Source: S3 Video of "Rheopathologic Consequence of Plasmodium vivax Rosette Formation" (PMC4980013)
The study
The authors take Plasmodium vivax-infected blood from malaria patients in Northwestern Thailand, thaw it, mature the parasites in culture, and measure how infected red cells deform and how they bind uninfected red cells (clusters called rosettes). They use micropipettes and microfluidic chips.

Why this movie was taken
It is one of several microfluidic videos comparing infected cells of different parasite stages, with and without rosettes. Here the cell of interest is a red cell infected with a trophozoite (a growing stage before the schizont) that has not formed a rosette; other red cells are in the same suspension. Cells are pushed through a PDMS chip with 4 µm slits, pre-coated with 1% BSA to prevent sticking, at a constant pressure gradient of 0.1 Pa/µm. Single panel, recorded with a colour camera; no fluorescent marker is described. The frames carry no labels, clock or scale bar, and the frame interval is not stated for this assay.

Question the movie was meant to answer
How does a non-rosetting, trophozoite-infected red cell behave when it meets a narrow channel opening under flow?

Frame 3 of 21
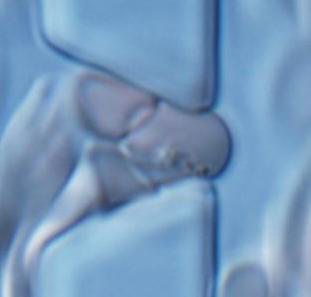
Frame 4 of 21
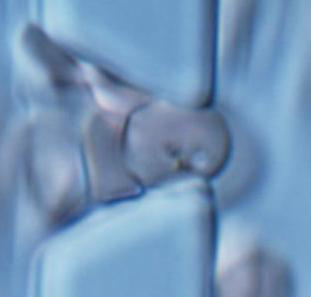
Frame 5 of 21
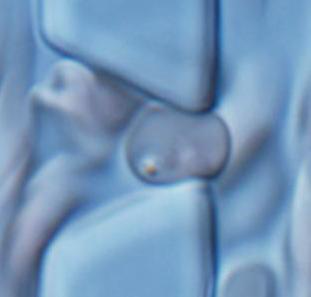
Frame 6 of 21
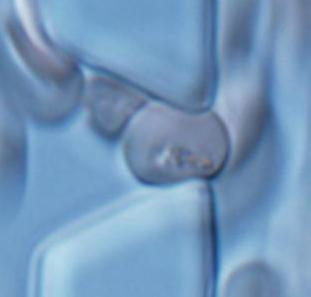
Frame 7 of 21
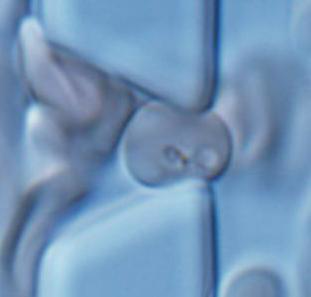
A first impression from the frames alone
Parasite contents keep changing arrangement while the trapped host cell barely moves. Seen: pigment is strung along the lower pillar (3), clusters in the throat with a clear body ahead (4), becomes one refractile speck at the rear (5), forms a row into the throat (6), then a ring or speck with a clear body ahead (7-9, 11), shows only a clear body (12, 15), or shows two structures (13-14). The outline changes very little. Some views recur (4/7/9/11, 12/15, 13/14), as expected for one object turning rather than for growth or damage. Inference: the parasite is turned by cytosol flow from fluid leaking past the membrane, or it moves by its own amoeboid activity. The background does not mention internal motion during arrest. Focus changes may explain part of it.

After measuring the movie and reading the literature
Trapped malaria-infected cells appear to roll in place
While a malaria-infected red cell is stuck in a narrow gap its outline hardly changes but its contents keep rearranging; in one longer movie of another cell this is a repeated roll in place that suddenly stops, and in the movie asked about a roll is likely but not proven.

The first reader's observation stands, but its cause is only partly settled, and three results limit it. No slit-held cell was filmed without flow; the S3 contents show no single direction of travel (4 upstream, 7 downstream, 1 still, of 12 pairs); and a schizont held in a micropipette, with no slit flow, also shuffles its pigment.

In S3 one trophozoite-infected cell is held for 13 frames. Its outline scarcely moves, while pigment and clear body appear in a new arrangement nearly every time. Interior correlation between frames is -0.01 to 0.55; the pillar beside it keeps 0.46-0.88. The pillar edges stay sharp, including in the two frames where no pigment is seen, so refocusing does not explain it. Frames 12 and 15 match well (about 0.8), but 13 and 14 do not.

S4, a single segmenting schizont, shows one way such change arises. A large round body appears downstream, crosses upstream, is followed by pigment, goes out of focus and returns every five to seven frames. In 15 of 15 hand-picked in-focus pairs it moved upstream. An automatic unselected match was less clear (29 upstream, 19 downstream, 11 still), partly as expected if the far face moves back. The five-frame recurrence exceeds all 2,000 shuffles. At about frame 70 the turning stops: 4 of 69 earlier pairs correlate above 0.6, then 56 of 56. Other cells still moved past, while the upper pocket behind the cell became quiet, which suggests jamming.

So S4 rolls about the line between the pillar tips; this is seen in one cell. That leaking fluid turns it is inference. In S3 I think a similar roll, added to local pigment motion, is somewhat more likely than not: pigment spreads 46 px along flow but 14 px across, whereas in the pipette-held cell the cluster and clear spot stay in place. Local motion alone, or parasite movement, remains possible. Whether the host membrane turns too is untested, and the frame interval is unknown.

The authors wrote 'wiggling' in the S3 legend and show single stills in Fig 2C; rotation is not described in the passages read. Turning contents within a fixed outline are known as tank-treading in free cells. What is left as new is one infected cell doing this while held at a slit and then locking. Whether locking marks the change to a lasting block would need many cells.

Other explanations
1. Local motion of pigment alone (Brownian or cytoplasmic) explains S3 without any turning: about 0.25 for S3. For: S1 does it without slit flow; no single direction in S3. Against: wide travel along flow, clear body moves too, pigment disappears at constant focus.
2. Parasite turns inside a stationary host membrane (cytosol flow): about 0.1 for S3; cannot be separated from whole-cell rolling. For: the smaller pigment-bearing ball in S5 reorients while the host bulge stays. Against in S4: pigment at the cell edge moves with the rest.
3. Amoeboid activity: about 0.07 for S3. P. vivax trophozoites are amoeboid (established knowledge). Against in S4 only: preserved arrangement, periodic return, abrupt stop. This does not rule it out for the S3 trophozoite.
4. Focus change alone: about 0.03. S5 frame 601 shows that defocus can hide pigment, but S3 pillars stay constant.
Cell replacement between frames is very unlikely: slow advance of the front and recurring views.

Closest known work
PMC9576269 (opened) is the nearest paper opened: cells in channel shear tank-tread; shape and alignment stay stationary while 'internally, the cell is constantly rotating'; it cites red-cell tank-treading from 1969 and 1978. Same: fixed outline, turning contents. Differs: freely suspended, uninfected cells, not held in a slit. Left as new: the same kind of motion in an infected red cell held at a slit, and its abrupt stop, in 1 cell (S4).
PMC3665641 (opened): model of infected cells rolling on a CD36 surface under flow torque; differs: receptor rolling, no internal markers.
PMC5017491 (abstract only): cell rotation by hydrodynamic forces in designed devices.
PMC8767062 (abstract only): flip-flopping of free red cells.
PMC4980013 (source, opened): 'wiggling' only.
Ten title/abstract searches found no report of an infected cell rolling in place at a slit; the search does not cover full texts.

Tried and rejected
Automatic ring matching in S4 failed before frame 70. Unselected patch matching did not confirm one direction in S4 (29/19/11) and gave none in S3 (4/7/1); a first slower version returned no output. The first draft said that no flow-free held cell existed; S1 is one, of a kind, and it weakens the S3 claim. The 13/14 recurrence was rejected. S3 periodicity is marginal. The energy centroid in S3 was contaminated by the pillar edge. No front-edge jump at the S4 lock. S5 has no clear short period. The hand-read S4 positions were selected for focus, so 15/15 is not a blind count.

